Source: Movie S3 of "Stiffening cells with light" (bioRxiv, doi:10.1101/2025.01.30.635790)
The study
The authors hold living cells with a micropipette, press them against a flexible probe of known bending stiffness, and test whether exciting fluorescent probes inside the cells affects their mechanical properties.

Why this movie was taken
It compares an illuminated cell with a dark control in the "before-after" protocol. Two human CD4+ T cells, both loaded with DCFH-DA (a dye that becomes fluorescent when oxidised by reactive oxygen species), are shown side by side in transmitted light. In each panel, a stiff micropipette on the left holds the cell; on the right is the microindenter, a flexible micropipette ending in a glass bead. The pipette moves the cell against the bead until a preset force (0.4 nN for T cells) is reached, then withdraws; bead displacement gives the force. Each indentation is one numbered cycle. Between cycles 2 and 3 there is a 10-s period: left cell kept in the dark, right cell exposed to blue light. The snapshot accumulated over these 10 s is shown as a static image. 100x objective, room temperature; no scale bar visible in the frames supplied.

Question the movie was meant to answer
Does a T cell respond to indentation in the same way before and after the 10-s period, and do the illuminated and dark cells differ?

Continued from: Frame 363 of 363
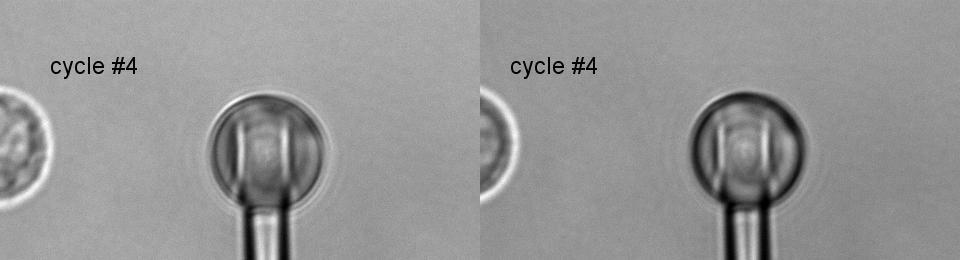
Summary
Each T cell resists the bead through its actomyosin cortex, with nucleus and cytoplasm probably sharing deeper load; cortical tension then helps restore its round shape. In cycles 1 and 2 (frames 1–163), both cells flattened at contact, pushed the probe back and rebounded without lasting dents, blebs or visible tethers. During the 10-s period, shown as static images (dark cell from frame 158, illuminated cell from frame 164), blue light excited abundant DCF in one cell while the control stayed dark. Transmitted light returned at frames 219 and 225, respectively, with both cells round. In cycles 3 and 4, the illuminated cell bent its probe as far as before while being indented only about a third as deeply; the dark cell showed no such change. On withdrawal from cycle 4 (frames 345–354), the illuminated cell also stuck to its bead, dragged it far backwards through an unseen strand and was partly pulled out of its pipette before the link gave way. Oxidants probably crosslinked cell proteins, but the movie shows neither oxidants nor cytoskeleton directly.

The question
Yes for this pair: the dark cell responds similarly before and after its pause, whereas the illuminated cell stiffens strongly, so the two diverge. In the illuminated cell, the share of pipette advance passed to the probe was 0.50 and 0.46 in cycles 1 and 2, then 0.73 and 0.76 in cycles 3 and 4; in the dark cell it stayed at 0.40–0.45. At similar peak bending, the illuminated cell's indentation fell to about a third, roughly a fivefold stiffening in a simple spherical-contact estimate. Its contact position and resting shape did not change. The same probe served before and after, so the direction of change does not depend on its calibration; absolute stiffness does. There is one cell per condition, and dye-free illumination is needed to identify the cause.

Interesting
1. The illuminated cell bonded to the glass in cycle 4 but not in cycle 3. The bead was pulled back about four times as far as it had been pushed, implying roughly 1.7 nN if the probe is linear, too much for one bare membrane tether. Photo-oxidised surface or crosslinked strands could explain it. Confidence is high that the pull occurred, low that light caused it, because this is one event. Many dark and illuminated contacts with passivated and bare beads, plus a membrane label, would test it.

2. Indentation stiffness rose several-fold while resting length and aspirated tongue barely changed. Crosslinking may have raised resistance to shape change more than resting tension. The measurements are clear, but the mechanism is a guess. Stepped aspiration, with actin or myosin inhibitors, would help separate them.

3. The stiffening is already present in the first load after light and the second retraces it, with no measurable growth or recovery. This suggests a step-like, lasting modification rather than a progressing response. Confidence is moderate over two cycles. Further cycles over minutes, with antioxidants added before or after exposure, would test it.

